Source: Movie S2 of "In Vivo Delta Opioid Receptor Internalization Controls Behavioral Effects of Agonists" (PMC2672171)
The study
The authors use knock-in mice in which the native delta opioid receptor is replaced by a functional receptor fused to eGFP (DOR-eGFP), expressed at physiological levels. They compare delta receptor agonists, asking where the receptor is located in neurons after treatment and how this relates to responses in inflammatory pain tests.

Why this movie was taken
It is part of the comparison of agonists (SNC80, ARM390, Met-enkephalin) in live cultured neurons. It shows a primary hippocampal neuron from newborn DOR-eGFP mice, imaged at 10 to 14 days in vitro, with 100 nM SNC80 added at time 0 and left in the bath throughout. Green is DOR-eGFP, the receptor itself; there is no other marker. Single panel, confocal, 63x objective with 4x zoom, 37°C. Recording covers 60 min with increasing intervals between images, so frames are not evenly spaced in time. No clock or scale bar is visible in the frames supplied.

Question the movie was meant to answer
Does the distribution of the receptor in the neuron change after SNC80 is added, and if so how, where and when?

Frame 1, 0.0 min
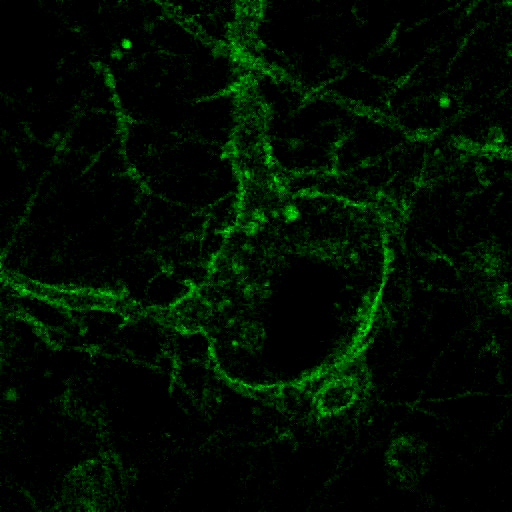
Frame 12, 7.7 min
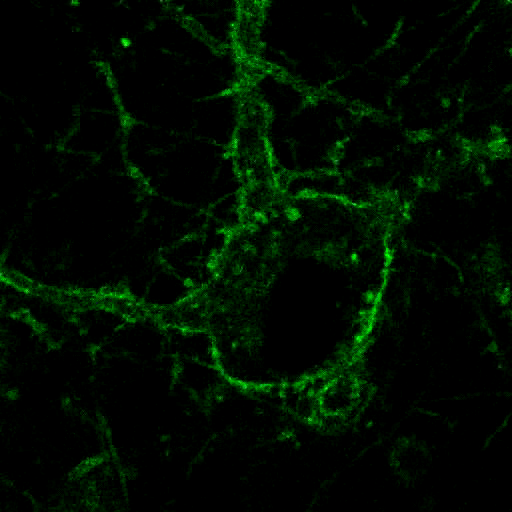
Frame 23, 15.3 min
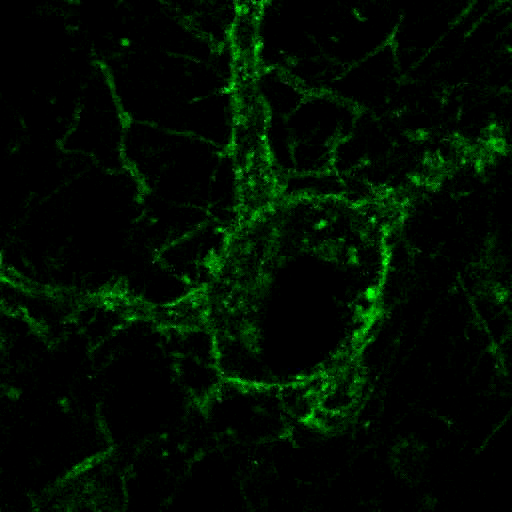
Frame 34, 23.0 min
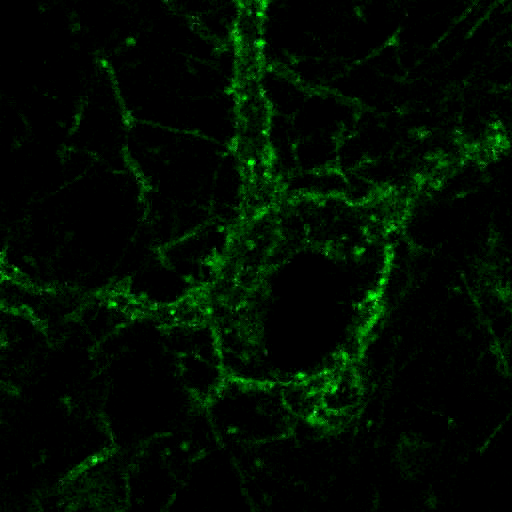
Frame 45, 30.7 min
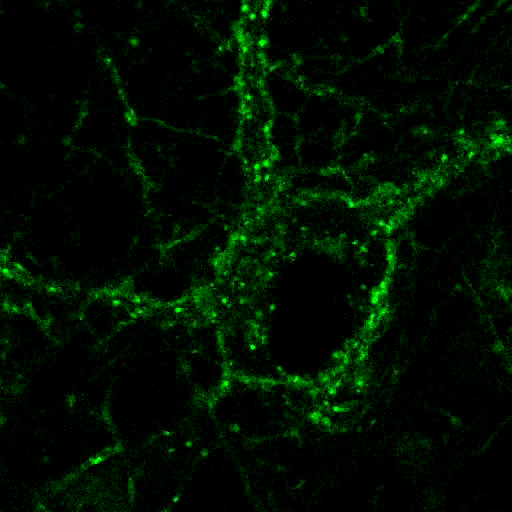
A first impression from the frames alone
An organelle-like perinuclear receptor cap, present at baseline, fills late and keeps a texture unlike the endosomal puncta. Seen: a faint band lies here from 0 to 3 min. It brightens from about 25 min, is a distinct compact cap by 46 to 50 min, and stays in place to 60 min. Its texture is finely grained and nearly uniform, while the bodies in the rim and dendrites are separate spots. The peripheral puncta come first. Known: delta receptors occupy the Golgi as well as the surface in neuronal cells, and agonist-internalized receptors are usually routed to late endosomes and lysosomes. Inference: a pre-existing compartment, perhaps Golgi/TGN, gains receptor during SNC80. The source could be retrograde delivery of internalized receptor, slowed export of new receptor, or a permeant agonist acting on an internal receptor pool. None of these is in the background, and a cap with this texture is not the obvious picture for lysosomes. Focus drift could contribute.

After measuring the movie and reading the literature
Opioid receptor builds up beside the nucleus
In one neuron given an internalizing drug, a faint patch of delta opioid receptor already lying against the nucleus became about three times brighter; a build-up near the nucleus was seen in 3 of 3 filmed cells whose receptor left the surface and in 0 of 1 whose receptor stayed there, but which organelle it is was not tested.

What was not tested comes first. The movies carry no organelle marker, z-stack, vehicle control or surface-label chase, so neither the identity of the patch nor the source of its receptor is shown.

The brightening itself is clear in this cell. A faint band lies against the upper nuclear edge from the first frames. With drift removed it holds at 28-29 grey levels through frame 24, leaves baseline at frame 41 and ends near 96, a 3.3-fold gain. Its ratio to the dendrite climbs from 0.69 to 1.81. It is about half as granular as dendrite or rim.

Several measurements limit the first reading. Cytoplasm left of the nucleus gains more (3.9-fold), earlier, and also becomes smoother; spots in the cap box rise from 2 to about 6. Rim and dendrite in this cell do not dim, and the whole frame brightens by half, so a simple transfer from surface to cap is not shown here. The supplied clock is unreliable: the paper's '5 min' panel of this cell resembles frames 36-44 by eye, labelled 24-30 min.

Across movies, perinuclear build-up occurs in 3 of 3 cells with internalization and 0 of 1 without. Met-enkephalin: 28 to 80. ARM390 at 1 uM: two compact patches, 62 to 203 and 48 to 129, though cytoplasm between them also doubles and one of two dendrite boxes rises. ARM390 at 100 nM: perinuclear/dendrite ratio 1.37 to 1.09 despite rising haze. Smooth compact patches are clear in 2 of the 3. The S3 cell argues against focus or gain as the whole cause, but one cell cannot exclude them, and nuclear sections shrink in all three movies measured. The Met-enkephalin cell makes a membrane-permeant drug unlikely as a requirement.

The likeliest organelle reading is crowded endosomes and lysosomes: the paper and a later hippocampal study report lysosomal targeting. Golgi/TGN entry is perhaps one in four. It is compatible with the known internal delta receptor pool, with TSH receptor return to the TGN, and with Fig 1B, where the perinuclear cluster is largely outside LysoTracker at 20 min, in striatal cells.

The source paper's Fig 1A lets the build-up be seen without comment in the passages I read. What remains new is modest: the time course of a patch present before drug. Table 1's image was not opened.

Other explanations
1. Packed endosomes/lysosomes over an unchanged Golgi: about 50%, the leading organelle reading. For: lysosomal fate reported, broad perinuclear rise, spot count up. Against: cap smoother than resolved vesicles and in the place of a baseline patch.
2. Endocytosed receptor entering Golgi/TGN: about 25%. For: baseline patch, smoothness, S4 compact patches. Against: no marker; neighbouring cytoplasm rises as much.
3. Slowed export of new receptor: about 10%. For: neuronal delta receptor can be held inside; no peripheral loss in S2. Against: fast threefold gain; rim loss in S1 and dendrite loss in one S4 box. Not excluded.
4. Focus or gain change as whole cause: about 10%. For: nuclear section shrinks about 11% in S2 and about 22% in S1, and S2 whole-frame mean rises by half. Against: cap outgrows the dendrite 2.6-fold; S3 nuclear section also shrinks (4876 to 4142 px, partly a threshold effect of late noise) with late haze 15 to 40, without a relative perinuclear rise. No z-stack can settle it.
5. Permeant agonist on an internal pool as a required cause: about 5%. Against: Met-enkephalin, a peptide not expected to cross membranes readily (established knowledge), gives build-up in its one cell.
6. eGFP brightness change with pH: unlikely main cause; untested.

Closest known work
Nearest: PMC2672171 (source; opened) - perinuclear and lysosomal receptor after agonist in the same cells. What is left as new is only the measured time course of a smooth patch already present at baseline.
PMC7583997 (opened): same delta-eGFP receptor, hippocampal cultures; mainly intracellular at 30-60 min and LAMP1 overlap up at 60 min with CYM51010. Same fate; no Golgi marker in passages read.
PMC8208814 (opened): delta receptor in a TGN38-positive pool in NGF-treated PC12 cells, and an internal pool in neurons; SNC80 activates it. Same resident pool; reports sensor recruitment, not receptor gain.
PMC5585343 (opened): endogenous TSH receptor reaches perinuclear TGN after uptake, about 60% of maximum by 10 min. Same geometry, other receptor and cell.
PMC8841419 (opened, review): delta receptor lysosome-targeted after SNC80; no TGN return in passages read.
PMC8112862 (abstract opening only): kappa receptor sent to different sites by different dynorphins.
Scherrer 2006, the original DOR-eGFP study, was not read: the id tried, PMC1480459, failed; the review gives PMC1480468.

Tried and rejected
Pure gain or focus artefact: disfavoured, not excluded. Permeant agonist as a requirement: disfavoured by one S1 cell. Dendritic spot counts as a timing test: uninformative, since the detector already counts membrane texture at baseline (38, later 42-50), so 'peripheral puncta come first' is not established by counting. Frame-to-frame pattern persistence: cap 0.62 at lag 1, dendrite 0.79; noise-limited, no claim made. Figure-to-movie matching was by eye because figures were not available to scripts. Texture as proof of organelle: rejected, as the left perinuclear zone also became smoother.

